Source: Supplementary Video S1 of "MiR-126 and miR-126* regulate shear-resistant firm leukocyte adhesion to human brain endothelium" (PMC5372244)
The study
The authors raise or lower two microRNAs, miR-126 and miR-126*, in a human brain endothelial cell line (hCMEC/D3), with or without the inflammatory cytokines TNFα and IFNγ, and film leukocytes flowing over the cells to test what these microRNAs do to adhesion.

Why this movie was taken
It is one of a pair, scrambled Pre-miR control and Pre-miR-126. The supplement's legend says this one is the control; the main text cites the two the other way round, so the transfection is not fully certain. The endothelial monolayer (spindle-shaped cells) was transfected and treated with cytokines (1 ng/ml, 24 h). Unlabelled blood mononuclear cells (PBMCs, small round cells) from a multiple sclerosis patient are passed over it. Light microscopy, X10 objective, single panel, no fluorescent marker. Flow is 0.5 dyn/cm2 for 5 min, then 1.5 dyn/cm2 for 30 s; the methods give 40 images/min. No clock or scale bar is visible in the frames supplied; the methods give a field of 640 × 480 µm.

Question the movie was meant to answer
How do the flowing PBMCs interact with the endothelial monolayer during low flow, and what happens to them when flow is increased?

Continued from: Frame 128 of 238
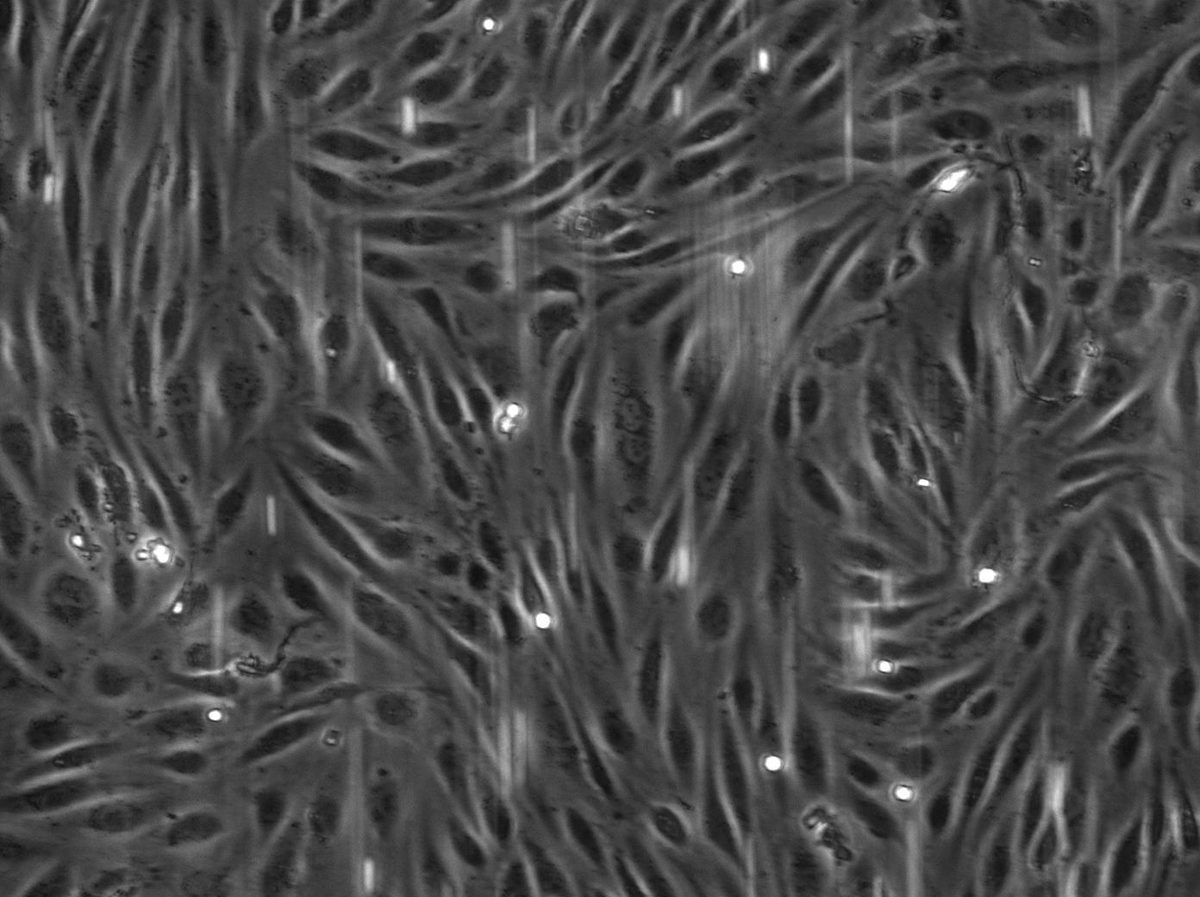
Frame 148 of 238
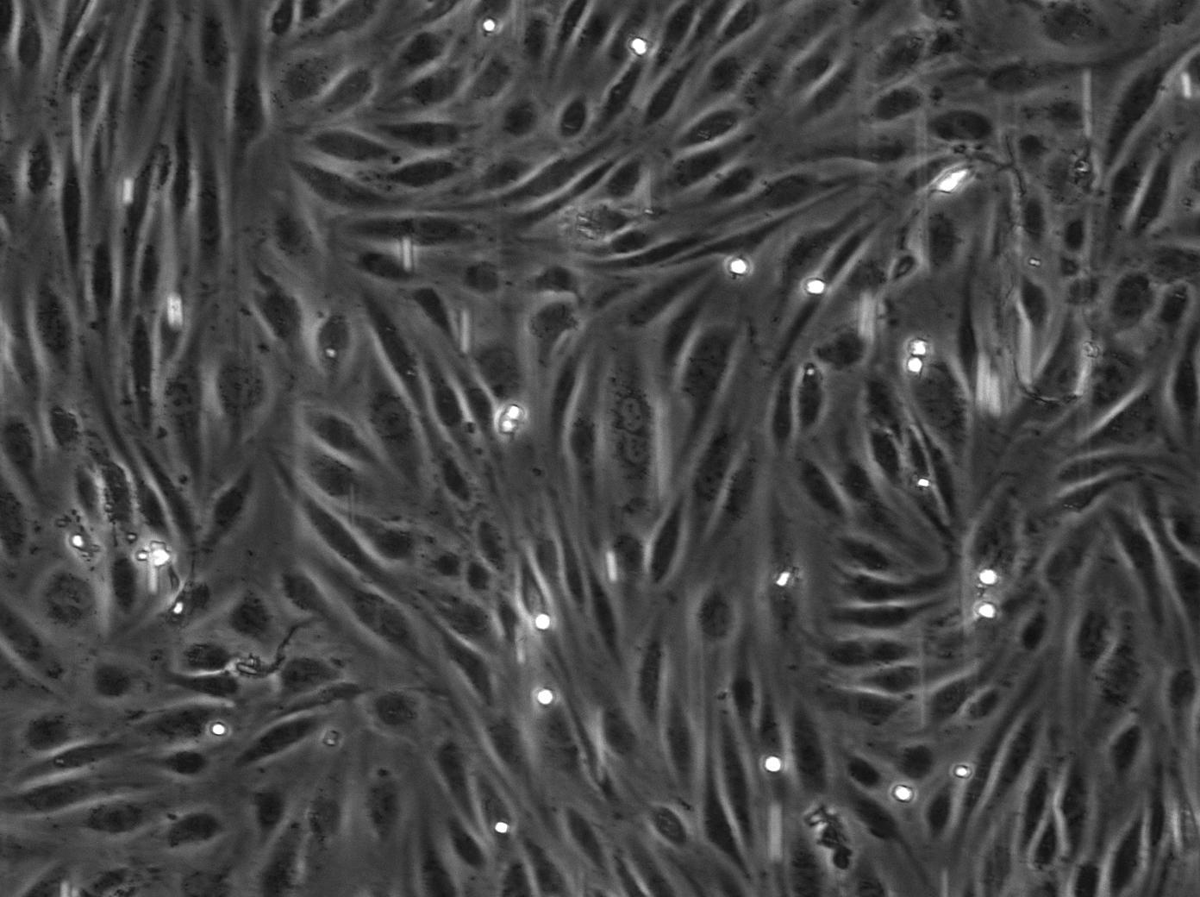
The endothelium is now accumulating PBMCs quickly, and one shows capture passing through a slow phase. At upper right of centre, it moved about 29 µm in 4.5 s, then crept at roughly 1 µm/s. An unbonded cell near the wall should travel at 100 µm/s or more at this shear, so adhesive bonds are probably breaking and re-forming, through selectins or VLA-4, before any full arrest. Another PBMC at lower left slipped about 7 µm and then held. Both moved toward the lower edge, giving the flow direction.

At least seven newcomers are now retained, some for only 5–10 s. Two lodged just downstream of a held PBMC; one of these later separated by about a cell width but stayed. Disturbed flow, PBMC–PBMC contact or a local patch of ligand could explain this pairing.

Capture remains selective: the sharp cell below the slender fan was only a brief tether, gone within 5 s, while the older arrests persist. The sheet stays closed.

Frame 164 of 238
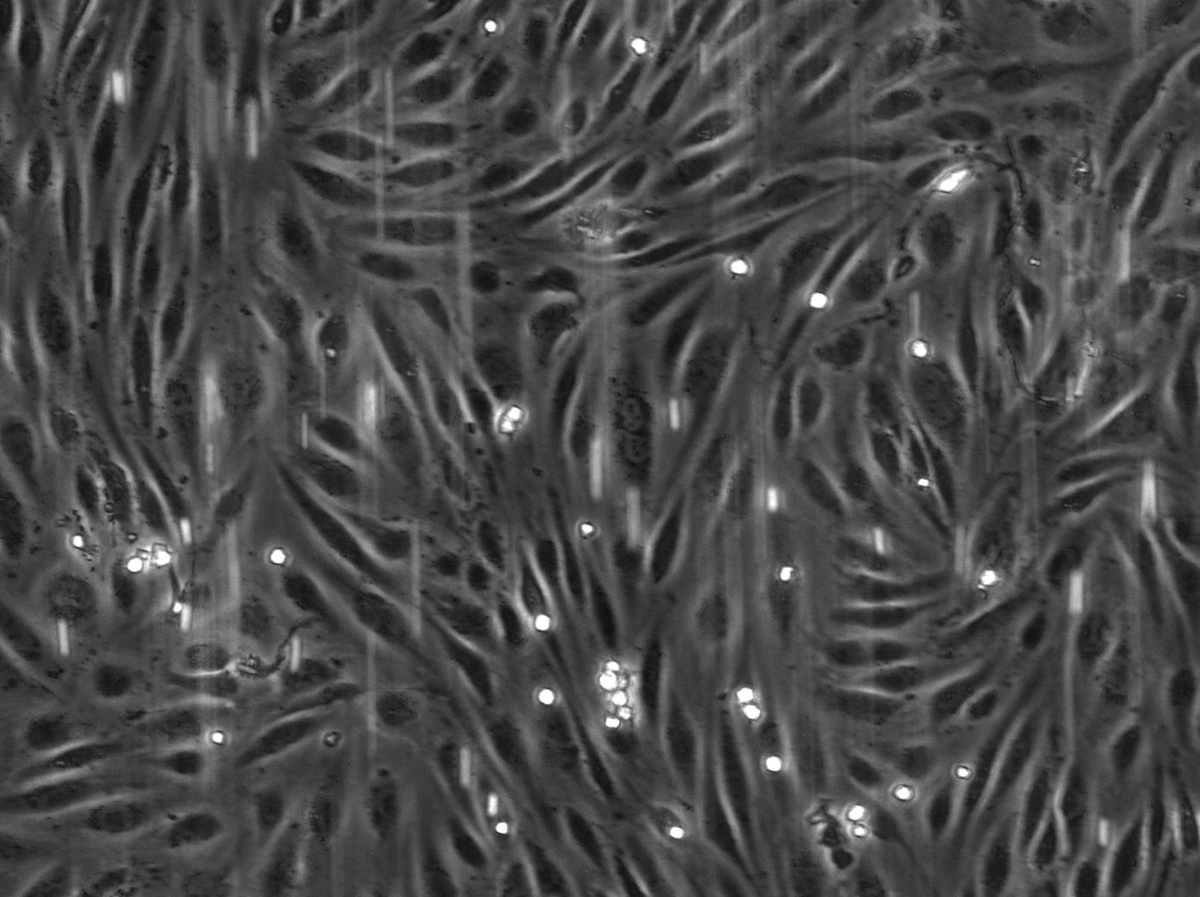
The endothelium is still gaining PBMCs, but the bonds holding them differ sharply in durability. Single arrests made earlier persist for another 24 s at the stated frame rate, while both cells lodged just downstream of a held PBMC have let go, one within 2 s and the other within about 6 s. Those two were probably sheltered by their neighbours or loosely attached, so the earlier count of retained newcomers included some transient cells. The creeping PBMC paused for about 6 s, crept another 7 µm in a similar time, and has now not moved for about 12 s, as if its bonds had strengthened from stepwise slipping to arrest.

New holds include one near the lower edge (about 16 s) and two beside the resident debris (about 12 s). Another pair landed side by side; one cell stayed while its partner swung downstream, so probably only the first is firmly bonded to the endothelium.

Clumps behave less predictably: one was gone within 5 s, and a sharp group of about six has only just appeared, too recent to call adherent. The sheet stays closed.

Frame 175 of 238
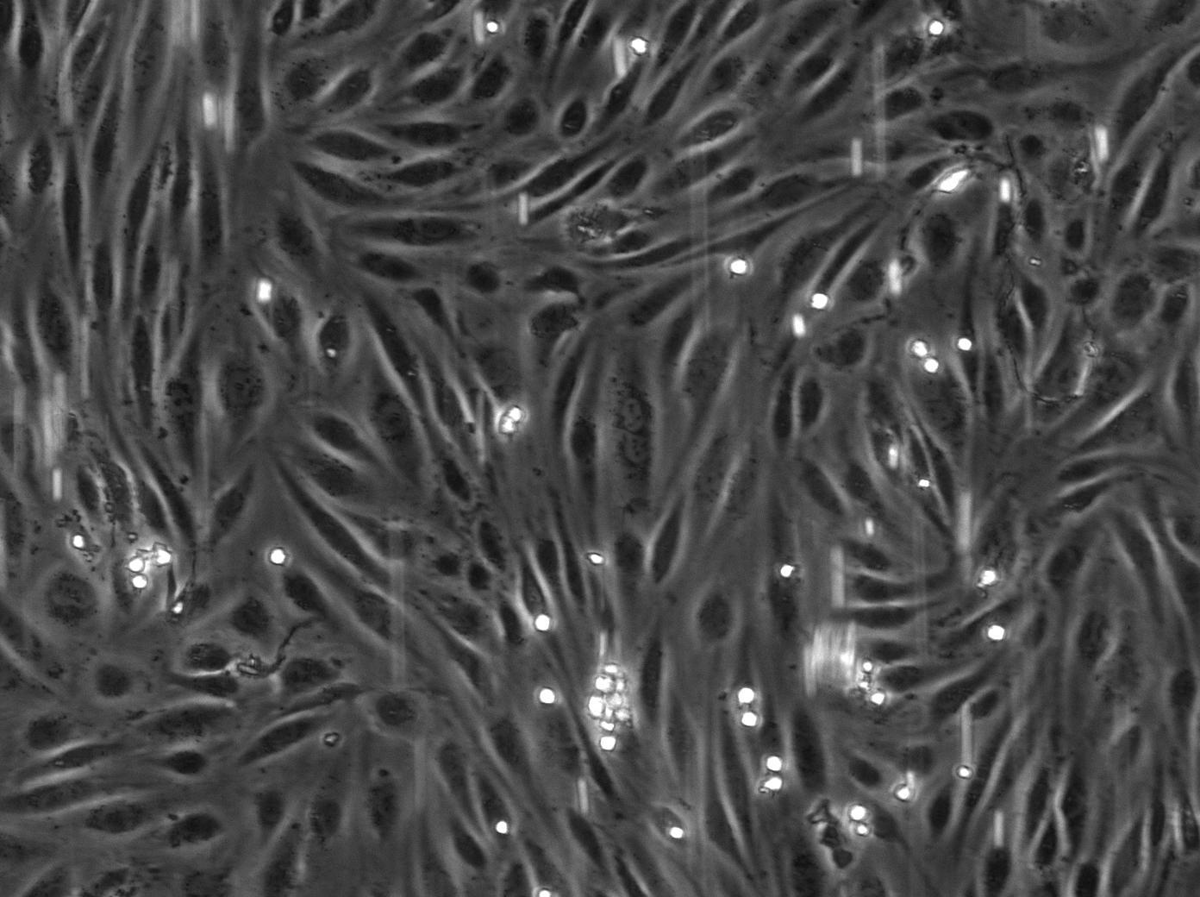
The endothelium is still accumulating PBMCs, and captured cells now appear to help catch others. The clump of about six over the lower central endothelium, too recent to judge before, has held for about 16 s and grown to roughly ten. Newcomers added around its edges, including one on its downstream end, may bond to leukocytes already held or be caught in the disturbed flow around them.

Capture remains reversible. A trio briefly stopped beside the slender fan left one cell, now held for about 10 s, while another group crept there and was gone within 9 s. The PBMC at lower left that had slipped and then held has now let go. Near the centre, another held PBMC began creeping downstream, speeding up from about 0.4 to 2 µm/s, so its bonds are probably turning over faster than they strengthen.

Most older single arrests have not moved, as expected of integrin-mediated adhesion. The sheet stays closed.

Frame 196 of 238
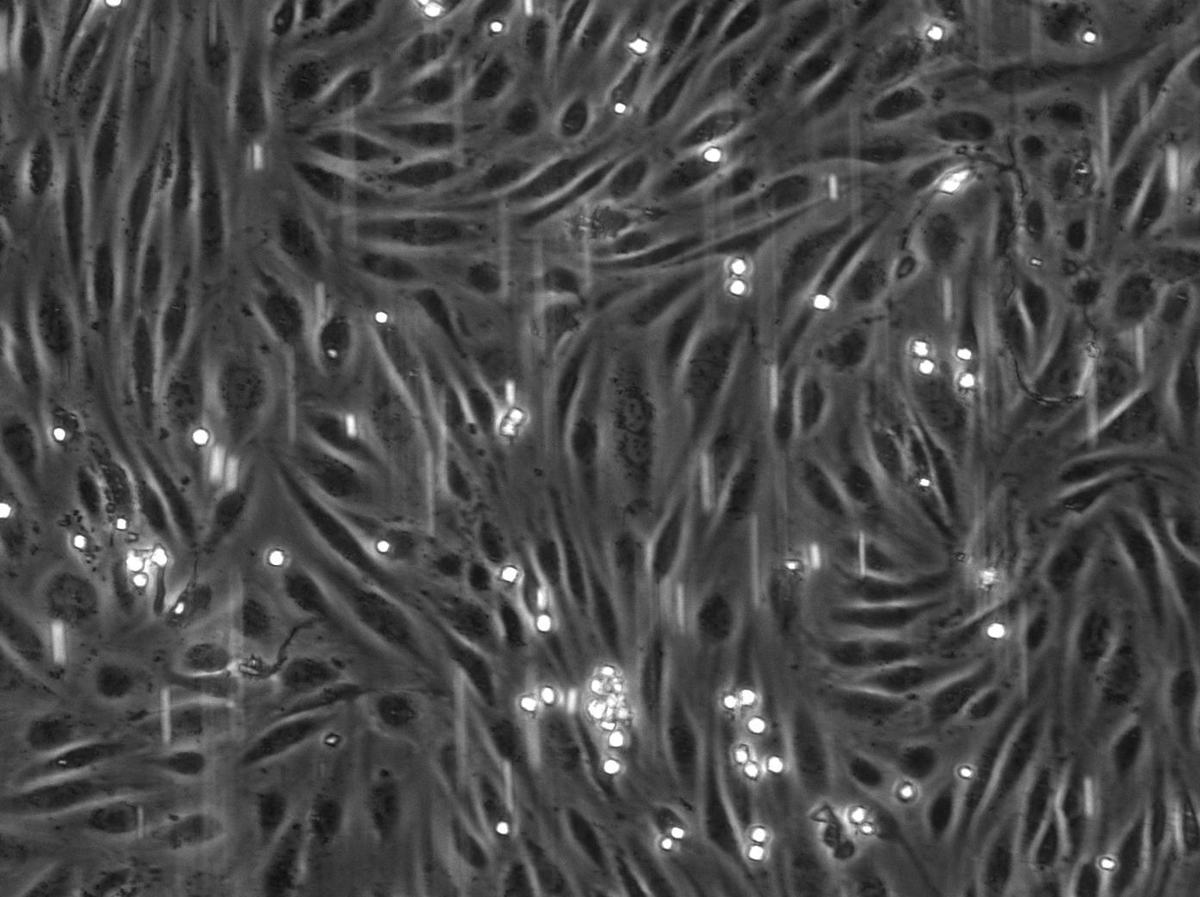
The endothelium is capturing PBMCs faster than it loses them, and many newcomers stop beside leukocytes already held. Over about 31 s, two separate pairs of PBMCs near the lower centre grew into a loose chain of eight along the flow. The lower partner of each pair let go or slid, and newcomers lodged around the cells that stayed. This supports secondary capture, through PBMC–PBMC bonds or slower flow in the wake of held cells, though a ligand-rich patch of endothelium could do the same.

Such company does not guarantee retention: several PBMCs that stopped against two held cells by the fan were gone within 6 s, leaving those two behind. The large clump has now held for about 47 s. Independent arrests also continue: single PBMCs at the upper centre and far left have held for about 25 s, while one older single arrest near the centre has been lost.

One arrested PBMC, just left of the fan, is behaving differently. Since it landed it has moved about 8 µm against the flow over some 70 s, and it is now dimming. Fluid drag cannot push a cell upstream, so it is probably crawling and beginning to spread. In other work, CD4+ T cells crawl upstream on ICAM-1 through LFA-1 (PMC6527389).

Short streaks persist, so shear has not obviously risen. The sheet stays closed.

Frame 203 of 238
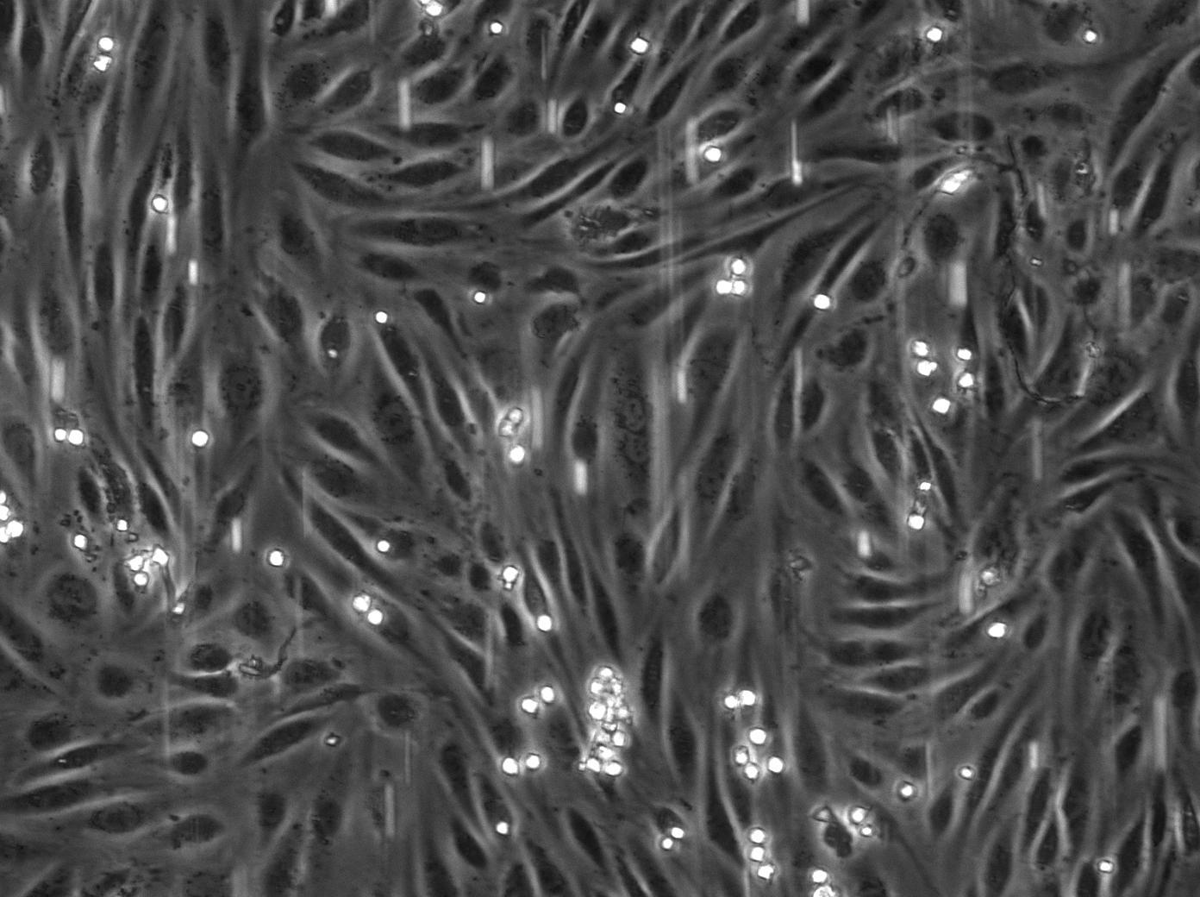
The endothelium kept cells where a passing clump was lost, showing how single cells can be retained when a group is not. One PBMC stopped on bare endothelium beside the lower end of the large clump; 1.5 s later a compact clump lodged against it, slid about 8 µm as a second cell separated, and was gone in the next frame, leaving two cells behind. Those two probably had direct endothelial bonds, while the rest held mainly to one another, and drag on a bulky clump could have overcome those links.

The upstream-creeping PBMC left of the fan has now changed from a bright sphere to a flat, irregular, dark-edged body within about 12 s. That is how a leukocyte looks when it spreads on the endothelium or starts to pass beneath it; death is less likely but not excluded. The older cell beside the fan is also dimming and flattening without moving.

New cells also lodged beside PBMCs already held at far left, centre and by the fan, and the large clump filled out downstream. These are mostly 1–5 s old, so some may be brief tethers. A pair at upper left built up one cell at a time; its first cell has held for about 9 s. Most other single arrests persist. Slow arrivals continue, with no evident shear rise, and the sheet stays closed.

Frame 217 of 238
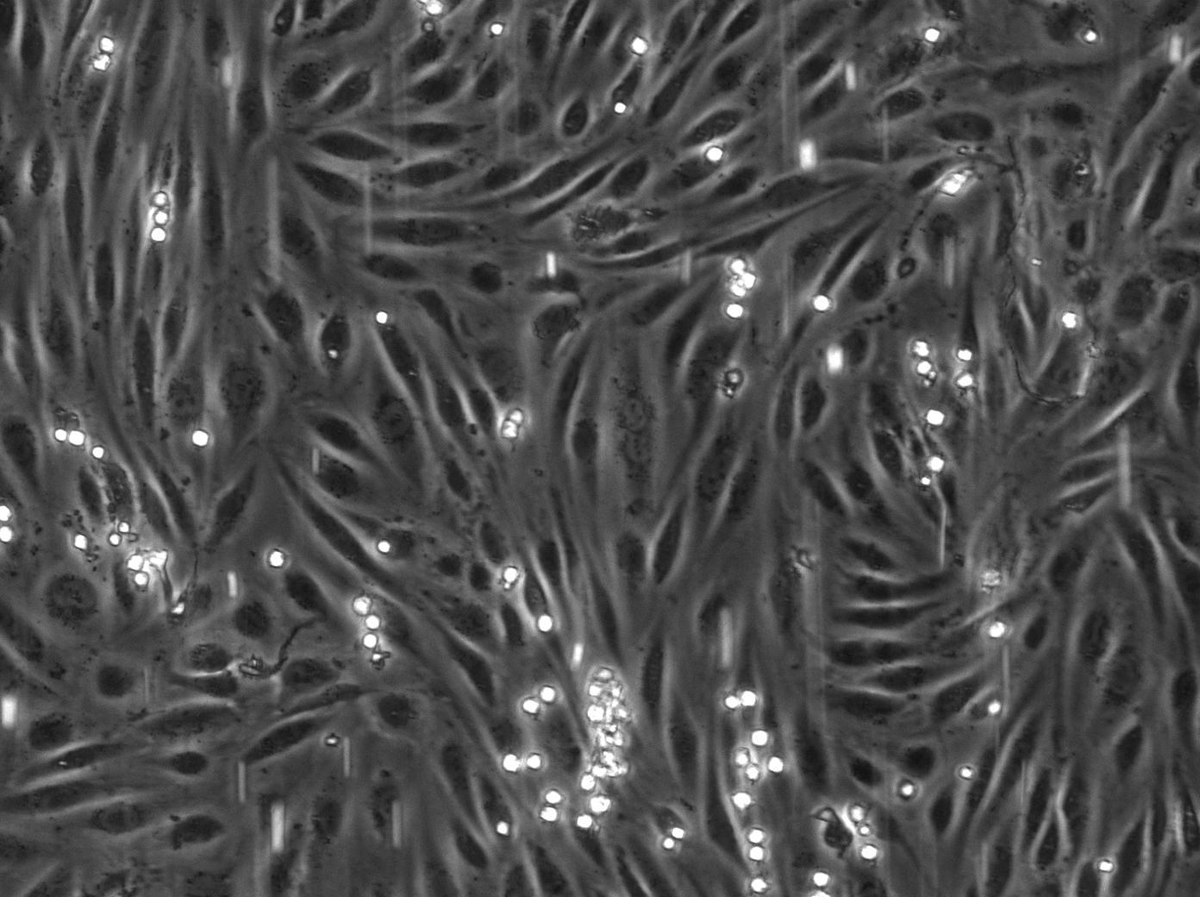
The endothelium is still gaining PBMCs, and much of the growth is now on the downstream side of cells already held. Over about 21 s at the stated frame rate, a lone PBMC on the left became a column of three, a pair left of centre became a chain of about four, and the large clump gained several cells at its downstream end. Repeated growth along the flow axis strengthens the case for secondary capture over randomly placed ligand patches, though PBMC–PBMC bonding and slowed flow in the wake remain indistinguishable.

Weak links still fail. One PBMC just upstream of the fan held for about 10 s, was joined by newcomers, and was gone with them within 3 s; another stopped beneath a doublet left of centre for less than 3 s. A dark-edged cell left its column, moved about 20 µm downstream in 4.5 s, then held for 3 s, probably by forming new endothelial bonds.

Some firm arrests are moving on to spreading. The older cell beside the fan is now a flat, grey, granular patch in the same place, and the first cell of the left column has begun to dim.

Most independent arrests and the upper-left pair persist. Short streaks give no clear sign of stronger flow, and the sheet stays closed.

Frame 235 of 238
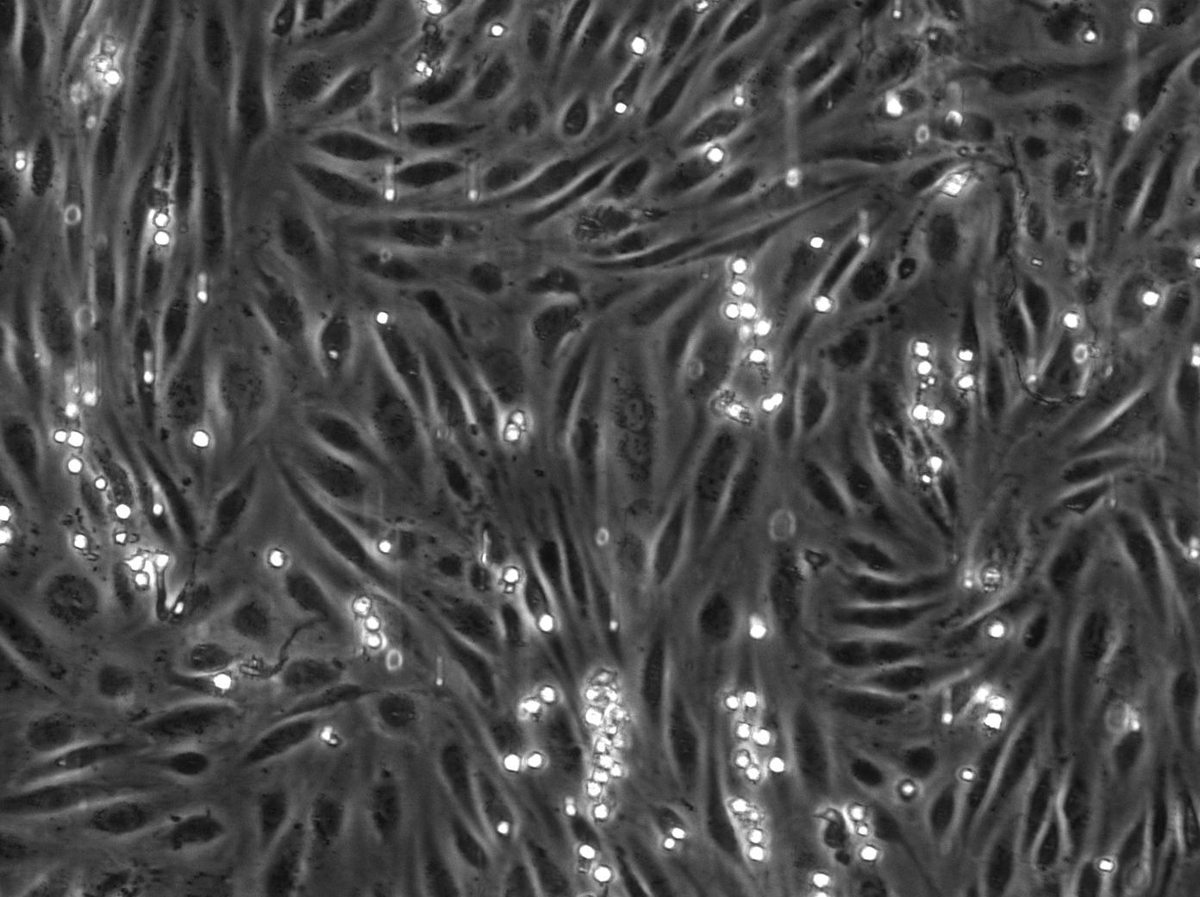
Flow over the endothelium is stuttering, so the many new round cells are not a burst of adhesion. Flow nearly stopped 3 s ago, ran normally 1.5 s ago, and has now nearly stopped again. Several PBMCs have a tail upstream and a sharp dot at its downstream end, as if they stopped mid-exposure; others appear as pale rings, probably suspended above the sheet. This may be pump handling around the flow change. Adhesion is overcounted in this frame, and the stronger shear is still untested.

While flow continued, real captures went on. New PBMCs gathered around the dark-edged cell that had re-attached in the upper centre, building a cluster within about 12 s. A clump by the fan slid about 35 µm in 4.5 s, then a small group from it held for about 18 s, probably as enough endothelial bonds formed to resist drag. A lone PBMC at lower left has held for about 16 s.

Arrested cells also keep changing state: the first cell of the left column turned dark in place over some 15 s while its two bright neighbours stayed, and the upper cell of the upper-left pair is fading too. Spreading, or the start of passage beneath the endothelium, would look like this. Most older arrests persist, and the sheet stays closed.

